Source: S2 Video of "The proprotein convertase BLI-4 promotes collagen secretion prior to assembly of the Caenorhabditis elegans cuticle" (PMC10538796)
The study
The authors study BLI-4, an enzyme of the furin/PCSK family that cuts other proteins, and the making of the first collagen-based cuticle of the worm embryo. They compare normal embryos with bli-4 mutants.

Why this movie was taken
It is the companion to a movie of a bli-4 null mutant embryo. The embryo here has the same null mutation, bli-4(cs281), but also carries csEx919, a transgene containing the whole normal bli-4 gene. Embryos were mounted at about the 24-cell stage, kept 4 h at 20°C, then filmed at 12°C on a Leica SP5 confocal. The view is a single grey transmitted-light panel; no fluorescent marker is shown. The methods give 20 planes 0.5 µm apart, every 15 min for 16 h; the file has more distinct frames than this predicts, so the frame interval is unsure. T=0 is printed on the first frame. Scale bar 10 µm.

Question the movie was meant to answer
How do the shape and behaviour of an embryo with this genotype change over time inside the eggshell, for comparison with the mutant lacking the transgene?

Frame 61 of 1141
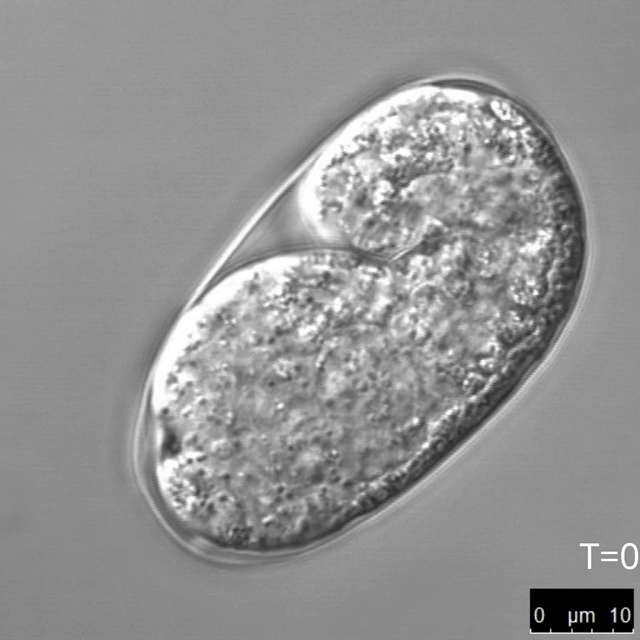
This *C. elegans* embryo is turning from a compact ball of cells into a worm; it is past the comma stage and approaching 1.5-fold, so elongation is already under way. A deep ventral cleft separates a broad lobe, probably the head, from a smaller one, the tail, which folds back along the belly for about two-fifths of the eggshell's length. The dorsal side follows the eggshell's curve, and fluid fills the gap at the cleft.

From other work, the epidermis encloses the embryo, then its actomyosin, mainly in the lateral seam cells (PMC6027879), squeezes the circumference while circumferential actin bundles channel that force into length. Muscle contraction later drives elongation past two-fold. An apical extracellular matrix, the sheath, helps distribute the force (PMC5769628); the epidermis then secretes the collagen cuticle that holds the worm's shape once the actin bundles are lost.

BLI-4, a furin-like protease, is needed for the epidermis to secrete cuticle collagens that carry furin-type cleavage sites (PMC11920829). This embryo lacks chromosomal *bli-4* function but carries a normal copy on csEx919, so the movie tests whether that copy supports elongation and lasting shape. Extrachromosomal arrays can be lost from some cells, and no marker here reports its presence. The smooth, intact outline shows normal early morphogenesis, but this stage precedes cuticle assembly and cannot yet reveal rescue.

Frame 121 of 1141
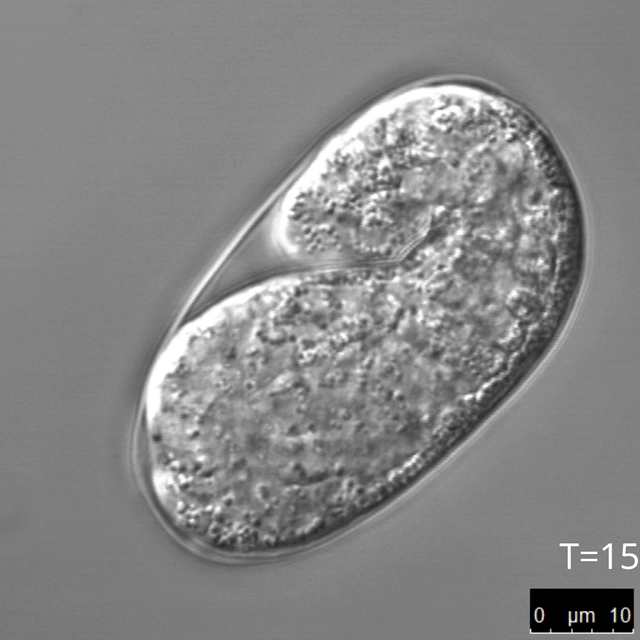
The embryo is elongating: its tail lobe now reaches about 3 µm further along the belly toward the head, and its tip is more tapered. The ventral body wall beside it has flattened, so tail and trunk now press together along a longer, straighter cleft. The eggshell keeps its size, so the lengthening body can only fold further, and the tail is pushing into the fluid-filled gap.

The likely driver is epidermal actomyosin squeezing the circumference, since this step precedes the muscle-dependent phase in other embryos. No actin or myosin is labelled here, and a slight roll of the embryo could add to the apparent advance. The printed clock moves from 0 to 15, presumably minutes, in a single jump, so twitching between the two views would be missed. One interval is too little to say whether the pace fits development at 12°C.

The outline stays smooth and unruptured, but this early lengthening still says little about BLI-4 rescue: the companion mutant, which has the same null allele but no array, also lengthens at this stage.

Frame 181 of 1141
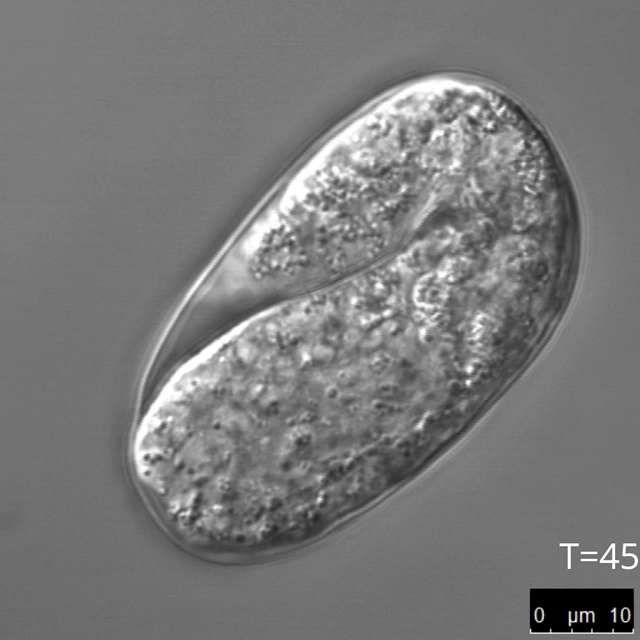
The embryo is continuing to elongate and has passed 1.5-fold, reaching about 1.75-fold. Over about 30 min, its granule-rich tail tissue has advanced another 6 µm or so along the belly, and its clear tip about 8 µm, to beyond the middle of the eggshell. That is 3-4 µm per view, much like the previous interval, so elongation looks steady. The tail tapers into a granule-free tip, probably epidermis, and the ventral cleft reaches deeper into the bend.

The head's ventral side changes too: it shows a shallow shoulder at T=30, then a smoother slope at T=45. The head could be narrowing as its epidermis tightens, but a roll or focus shift is also possible, since different granules and rounded bodies come into view in the trunk.

Epidermal contraction remains the likely driver. Muscle twitching cannot be judged, because the T=45 view is one held image rather than continuous observation.

The main outline stays smooth, with no bulge or rupture. This supports intact early morphogenesis but still precedes the test of whether the transgene restores lasting cuticle-held shape.

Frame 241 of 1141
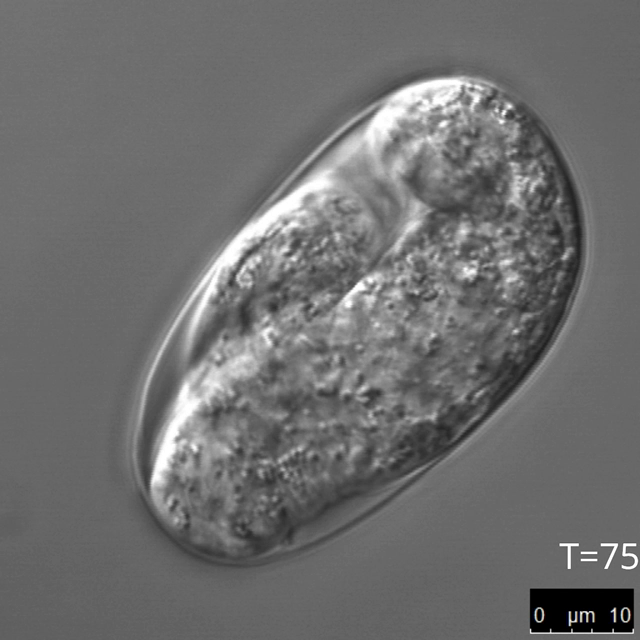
The embryo has reached roughly two-fold length and is probably starting to move by muscle. Between T=45 and T=60 the tail advanced about 10-13 µm along the belly to near the head end, roughly three times the gain of earlier intervals, so the steady rate I described earlier no longer holds. A roll bringing more tail into the plane could add to true lengthening.

By T=75 the posture has changed. A fluid-filled notch separates the tail segment from the rounded bend, the head's dorsal side has pulled away from the eggshell, and the visible tail ends farther back. The tail has more likely turned out of the plane than shortened. In other embryos muscle activity begins at about 1.7- to 1.8-fold and bends and rotates the body (PMC11189629), and muscle pull on the epidermis is then needed to pass two-fold. Single held views cannot show a twitch directly.

The body surface remains smooth and unruptured, but cuticle-dependent shape is still untested.

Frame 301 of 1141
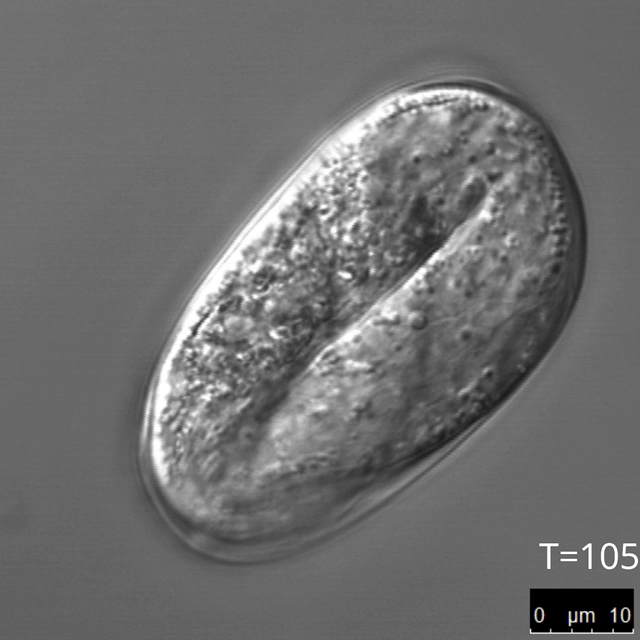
The embryo is at or a little past two-fold and keeps changing posture, now most likely by muscle. At T=90 the tail half lies against the trunk for nearly the whole eggshell, ending bluntly beside the head. This full-length return supports my reading that the tail had turned out of plane at T=75, not shortened.

By T=105 that end is no longer visible. Granule-rich tissue, probably intestine, fills much of one arm, while the other looks smoother and poorer in granules. The body has probably rolled about its long axis, showing different tissues, although a change in focal plane could contribute. Such rolling fits alternating contraction of body-wall muscle quadrants, but each posture is a held view, so no twitch is actually seen.

The change in length is uncertain because part of the body is hidden. A few fine transverse lines along the cleft at T=90 may be compression folds in the epidermis; they are not evidence of cuticle. The surface stays intact, but rescue by the transgene remains untested until cuticle must hold the shape.

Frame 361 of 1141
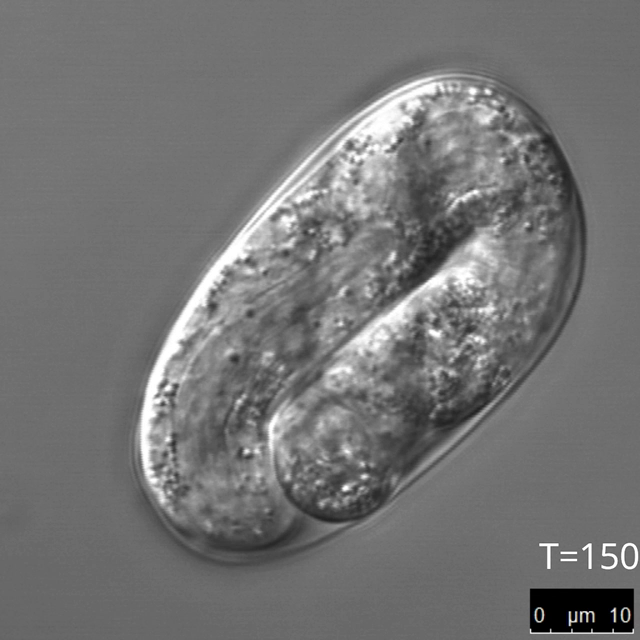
The embryo has probably gone past two-fold and is now elongating with its muscles working, because its body folds more tightly and lies in a new posture at each 15-min view. At T=120 the body has drawn back from one eggshell pole, leaving a gap. By T=135 it refills much of that pole, but one arm is sharply indented, as expected of a bending body wall. By T=150 that arm lies against the shell again, and a rounded, granule-bearing segment about 11 µm across sits beside the other arm near the opposite pole. This is more likely a bend leaving the focal plane than a body end.

The arms look narrower than at T=105, which fits circumference being converted into length, although the different optical section makes this uncertain. The smooth, finely lined tissue in the longer arm may be pharynx.

Passing two-fold would imply working muscle-epidermis attachment. The intact, smooth surface is encouraging, but does not yet test cuticle-held shape.

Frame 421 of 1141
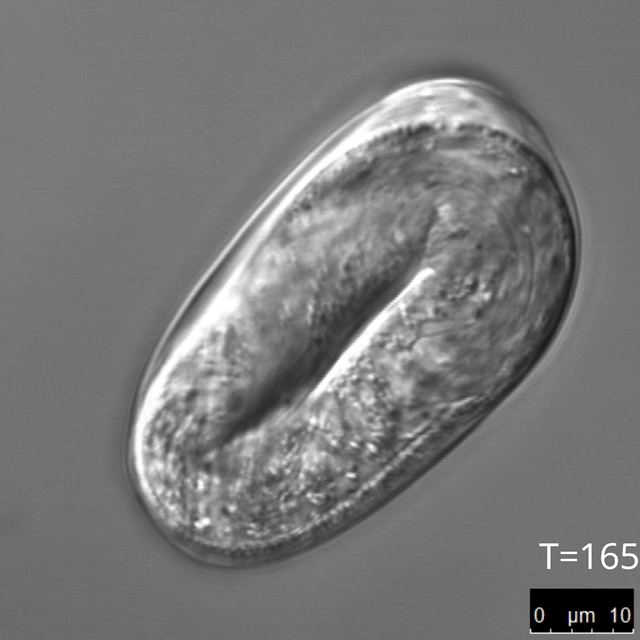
The embryo has shifted into another posture, most likely by body-wall muscle contraction, and now shows one smooth, continuous fold in this plane. Between T=150 and T=165 the body drew back about 4-5 µm from the eggshell pole at the bend, and the rounded segment beside the arm disappeared. That segment's loss fits a mobile loop leaving the plane, but does not prove it was a bend rather than a body end. Because these are two held views, the contraction itself is unseen.

Fine curved lines follow the body around the bend, and a line runs along the outer side of the granule-rich arm. They could be muscle, internal tissue boundaries or overlapping body edges. This arm is about 13-14 µm across up to the shell, so it does not confirm the narrowing I suggested last time; further elongation remains unproven while other folds may be hidden.

The surface stays smooth despite repeated bending, but nothing here yet tests cuticle-held shape.

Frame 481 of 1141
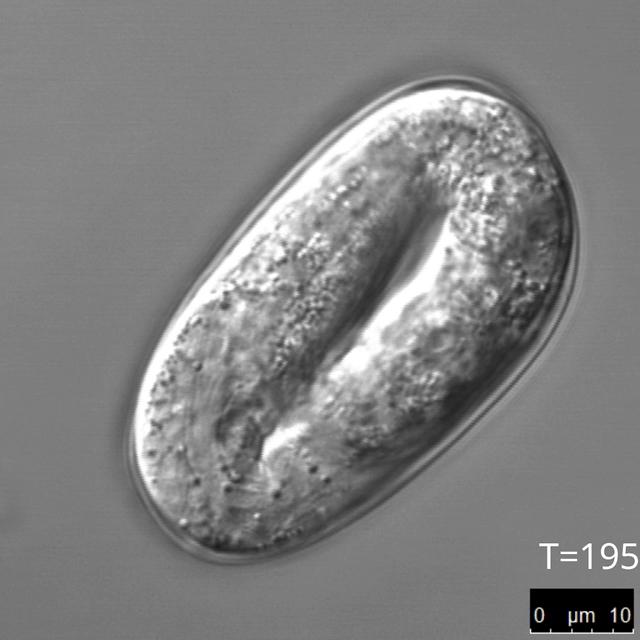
The embryo keeps changing posture, most likely through body-wall muscle, without clearly getting longer in this plane. At T=180 the body has moved back toward the eggshell pole it had left at T=165, to within about 1.5-2.5 µm, and by T=195 it lies flush against it, so that gap came from a passing posture rather than lasting shrinkage. At T=180 granule-rich tissue, probably intestine, lies in both arms along one long cleft.

By T=195 the arrangement differs again: the cleft is wider near the first pole and narrows or breaks up toward the other. There, smoother tissue with fine curved lines and scattered granules rounds the bend, next to a small rounded structure, perhaps the edge of another fold. A roll or slide of the body inside the shell probably brought these tissues into view, though a focus change could contribute.

Granules in both arms fit a long gut folded back on itself, but the arms remain roughly 12 µm wide, so further elongation is unproven. The surface is still unruptured; cuticle-held shape remains untested.

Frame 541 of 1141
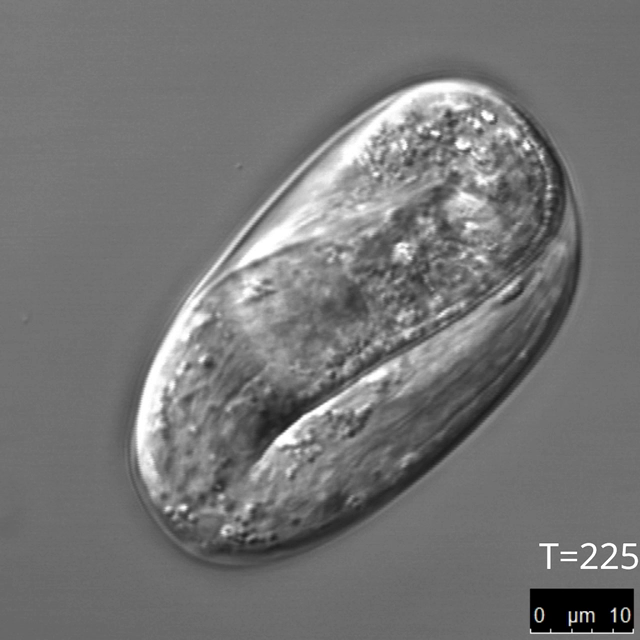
The embryo is now bending and rolling in more complex ways, most likely by body-wall muscle, and its body probably crosses over itself inside the shell. At T=210 the long fold draws back from one eggshell pole, and a separate granule-bearing segment occupies that end. Short ridges along the inner side of the bend, at the cleft, fit surface buckling under compression.

By T=225 a broad segment runs obliquely across the shell, between smoother tissue on one side and an arm with fine lengthwise lines on the other. Three lengths packed together would support growth past two-fold, although overlapping planes make the count uncertain. The lined arm is about 10-11 µm across, slightly narrower than before, but the oblique segment remains about 13 µm.

Small granules line up just beneath the oblique segment's surface, probably in the epidermis; their identity is unknown, and they are not evidence of BLI-4 or collagen secretion. The body remains unruptured, but cuticle-held shape is still untested.

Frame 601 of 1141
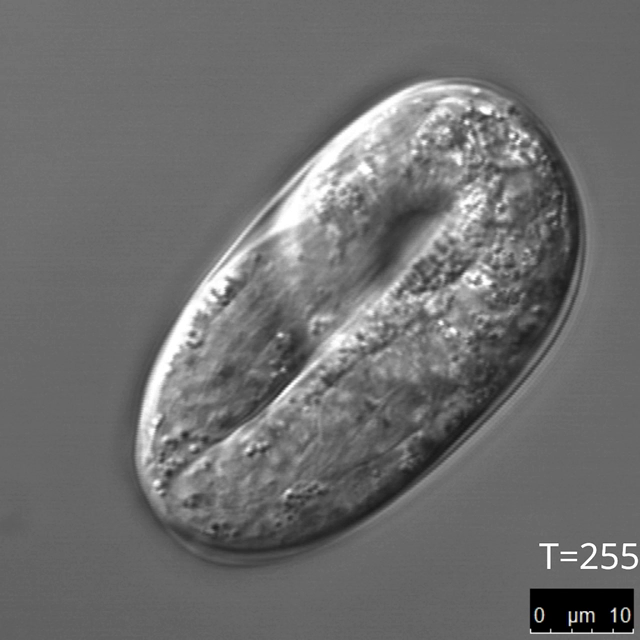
The embryo has unwound from its oblique crossing into another bent posture, most likely through body-wall muscle, but still shows no clear gain in length. By T=240 the oblique segment has given way to two main arms along a long cleft, so the three lengths I suggested at T=225 were either a passing arrangement or an overlap, and weaken as evidence of growth. A transverse groove across the smoother arm persists, in altered form, at T=255, which fits a kink or another length passing beneath.

At T=255 fine ridges fan around the tight inner bend, where the epidermis would be compressed; they resemble buckling rather than cuticle ridges. Packed granules line the other arm's cleft edge, so this subsurface population, probably epidermal or intestinal, is seen again in a new posture.

That arm measures roughly 15 µm across, possibly including overlapped tissue, so steady narrowing is not supported. The surface withstands repeated bending intact, but lasting cuticle-held shape remains untested.

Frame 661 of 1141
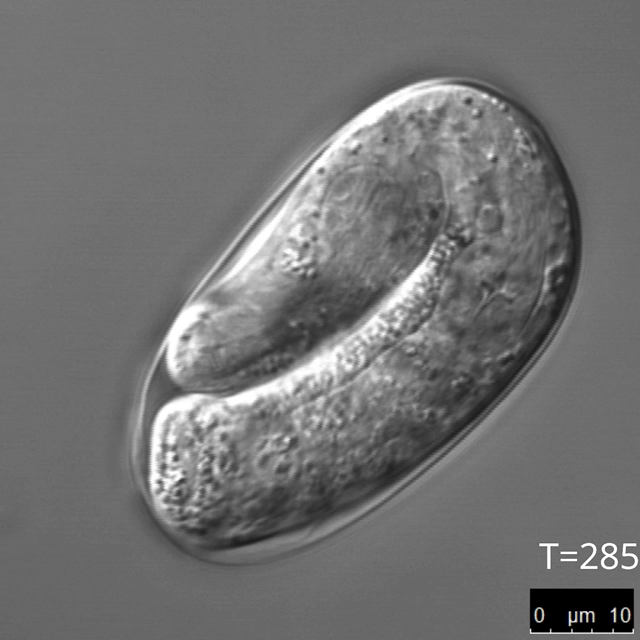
The embryo first wraps smoothly around the whole shell, then changes posture sharply, most likely through muscle contraction. At T=270 body tissue rounds both eggshell poles, with fine lengthwise lines in the smoother arm. By T=285 both arms have drawn back a few µm from one pole, facing a fluid-filled gap: one as a narrow tip about 8 µm across, the other as a blunt, granule-packed end. Because the body joined there at T=270, these are more likely folds leaving the plane than a new head or tail, though a slide could also bring in a true end.

A granular band about 3 µm thick now lines the cleft, with a thin boundary separating it from deeper tissue. This favours epidermis, perhaps a thickened ridge between muscle quadrants, over my intestinal alternative. The rounded, finely lined contour at the inner bend may be pharynx or an overlapping fold.

Length gain remains unproven. The surface is smooth and unruptured, but no cuticle is identifiable, so lasting shape remains untested.

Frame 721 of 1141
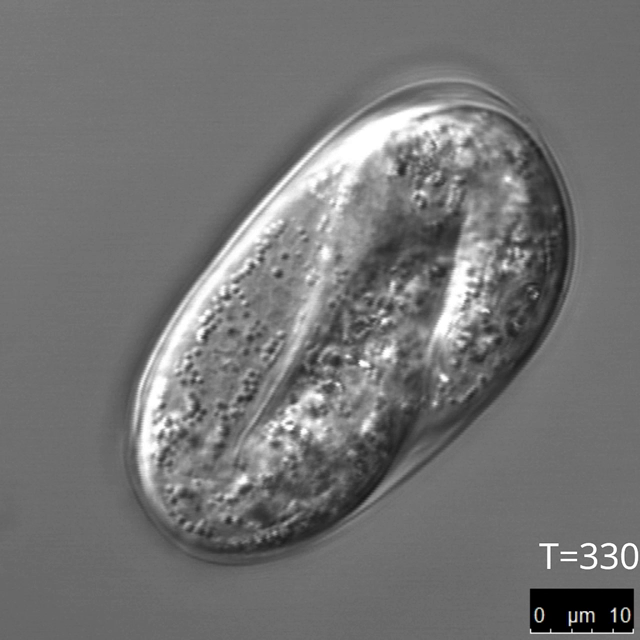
The embryo refolds at every view, most likely through body-wall muscle, and its lengthening is now better supported. At T=300 a body length crosses near one eggshell pole. By T=315 two arms lie along a cleft, and by T=330 three lengths pack side by side, each roughly 9-11 µm across. I discounted a similar arrangement at T=225 as possible overlap; its return, with clearer boundaries, strengthens the case for growth past two-fold, though different planes could still mislead.

Organs are also becoming recognizable. At T=315 an oval about 7 µm across with a central slit is probably a pharyngeal bulb around its lumen, with granule-rich tissue, probably intestine, beyond it. Fine lengthwise lines in the other arm fit muscle or epidermis.

At T=330 granules form rows flanking a sparser strip in the outer arm. In other embryos the epidermis thins over muscle, which could exclude granules there, but this is a guess.

The comparison with the companion mutant now becomes informative. At T=315-330 that embryo, with the same null allele but no array, has settled into one two-armed posture with a head arm about 17 µm thick, while this body is thinner and still refolding. That is the first visible sign of rescue, although whether cuticle itself holds the shape cannot be seen.

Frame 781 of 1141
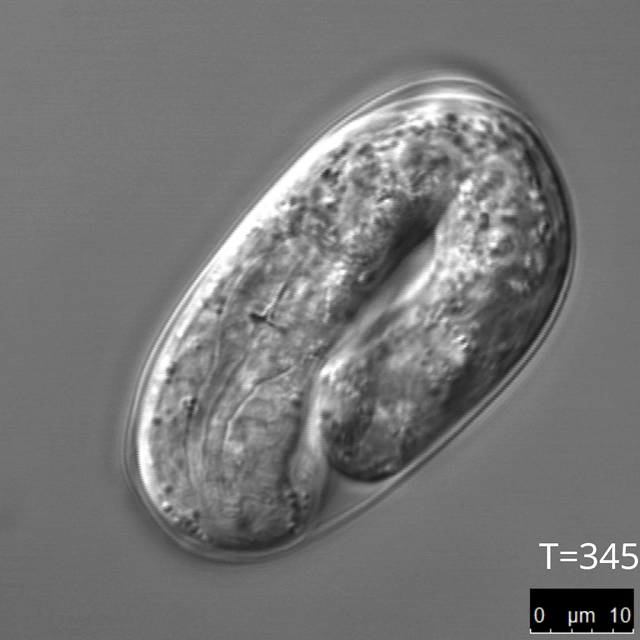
The embryo has rolled or slid into a posture that exposes its head, and its pharynx now appears well organized. In one jump, the three side-by-side lengths give way to two arms joined around one eggshell pole. In the smoother arm, a small dark Y- or T-shaped mark is probably the three-rayed lumen of the pharyngeal terminal bulb, perhaps with early grinder. Fine curved lines running toward the opposite pole fit the pharynx's lumen or outer boundary, and granule-rich tissue beyond the bulb is probably intestine. This supports the pharyngeal bulb I proposed at T=315.

The other arm ends bluntly beside the head, across a fluid-filled gap, and is probably a bend leaving the plane.

Organ formation is therefore proceeding along with body movement. The pharyngeal lumen later carries its own cuticle, but transmitted light cannot show whether that has begun. The body remains smooth, unruptured and mobile, whereas the companion mutant keeps its blunt posture at this clock. That fits rescue, but which matrix holds this body's shape cannot be seen.

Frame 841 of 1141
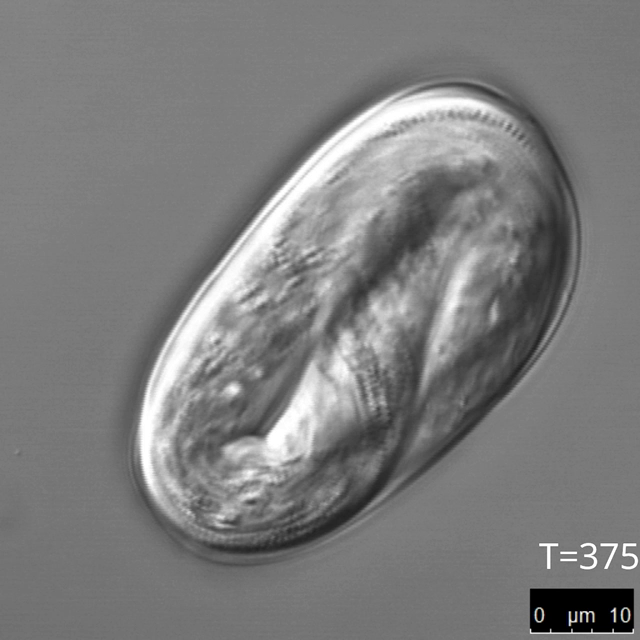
The embryo's surface layer now shows what may be its first cuticle-like pattern: evenly spaced transverse marks, roughly 0.8 µm apart, appear at T=375 along the body's outer curve at both eggshell poles and, ladder-like, on a segment crossing between them. In other embryos, furrow collagens take up their periodic places from the three-fold stage, and initial secretion of one of them, DPY-7, is severely reduced in *bli-4(cs281)* embryos (PMC13225626), so regular annuli would be informative here. The clearest row is more even than the granule rows seen elsewhere in this body, and buckling explains it less well than it did my earlier ridges, because it lies on the stretched, outer side of a bend. Against annuli, it appears to lie about 1 µm inside the outline; muscle structure, furrows in the earlier matrix or lined-up epidermal granules could look alike, and a different surface in focus could have revealed it. Early annuli are therefore a guess.

The embryo also refolds twice, probably by muscle: at T=360 a granule-rich arm lies beneath a length arching over one pole, then at T=375 several lengths cross. This adds support for elongation well past two-fold. The companion mutant is nearly still by this clock, so the continued refolding fits rescue.

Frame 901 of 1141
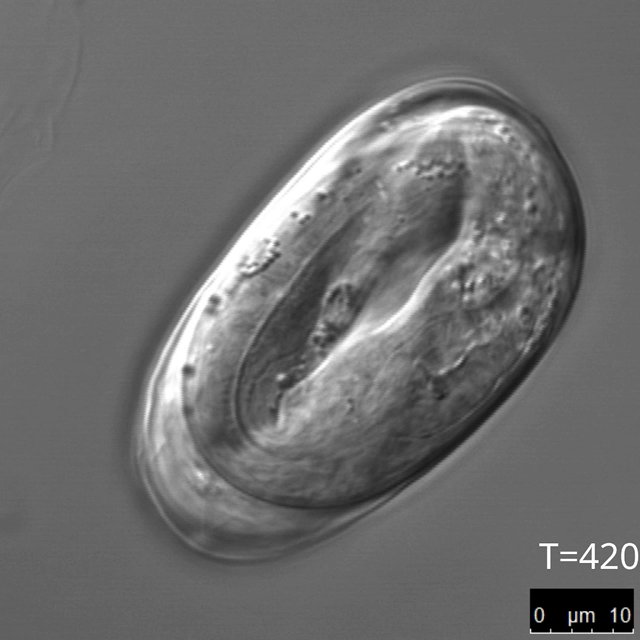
The embryo is still refolding strongly, most likely by body-wall muscle, and has kept its long, thin form through three new postures. At T=390 several lengths pack together, with a rounded granule-rich segment about 11 µm across beside them, probably a fold cut crosswise. At T=405 long arms lie along one cleft. By T=420 the body has drawn away from one eggshell pole with a crisp outline, while another length lies out of focus beneath.

The transverse marks I guessed were early annuli recur at T=390, as a short ladder-like row about 0.7 µm apart on the outer curve at one pole. There they merge with granules just beneath the surface, which makes lined-up granules a real alternative. Faint marks at T=420 lie on an inner bend, where compression could cause them, so cuticle is not confirmed.

A jagged line beside granule-rich tissue may be the gut lumen. A sphere about 2.5 µm wide at the cleft mouth at T=405, and granular material in the cleft at T=420, could be shed cell debris or overlapping tissue. No breach in the body wall is visible, and no bulging or shortening suggests loss of shape. The companion mutant is by now short, blunt and almost motionless, so the difference fits rescue.

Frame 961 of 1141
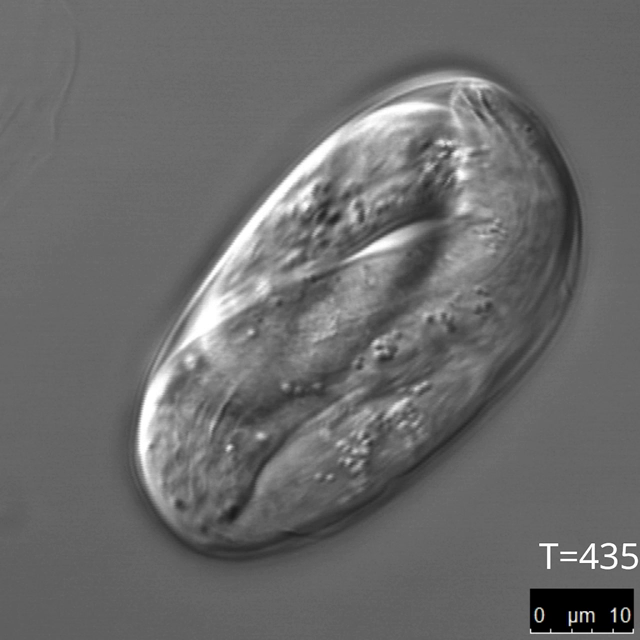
The embryo has refolded again, most likely by body-wall muscle, and keeps a long, narrow form without visible loss of shape. Between T=420 and T=435 the body refills the eggshell pole it had left, so that gap was another passing posture. A granule-rich length, a smoother oblique one and an outer arm now lie together, the outer arm roughly 9-10 µm across. This fits a body well past two-fold, although overlap prevents a length measurement.

Granules gather in discrete clusters and short rows along the arms, with clear tissue between them. They may be epidermal or intestinal.

Sharp short lines fan out at the opposite pole, where two lengths meet. They could be surface folds, a loosened matrix or part of the head tip, and they are too few and uneven to support annuli.

The granular material in the cleft is no longer visible, so there is no sign of accumulating debris. The surface remains unruptured, which is consistent with rescue, but cuticle itself is still not identifiable.

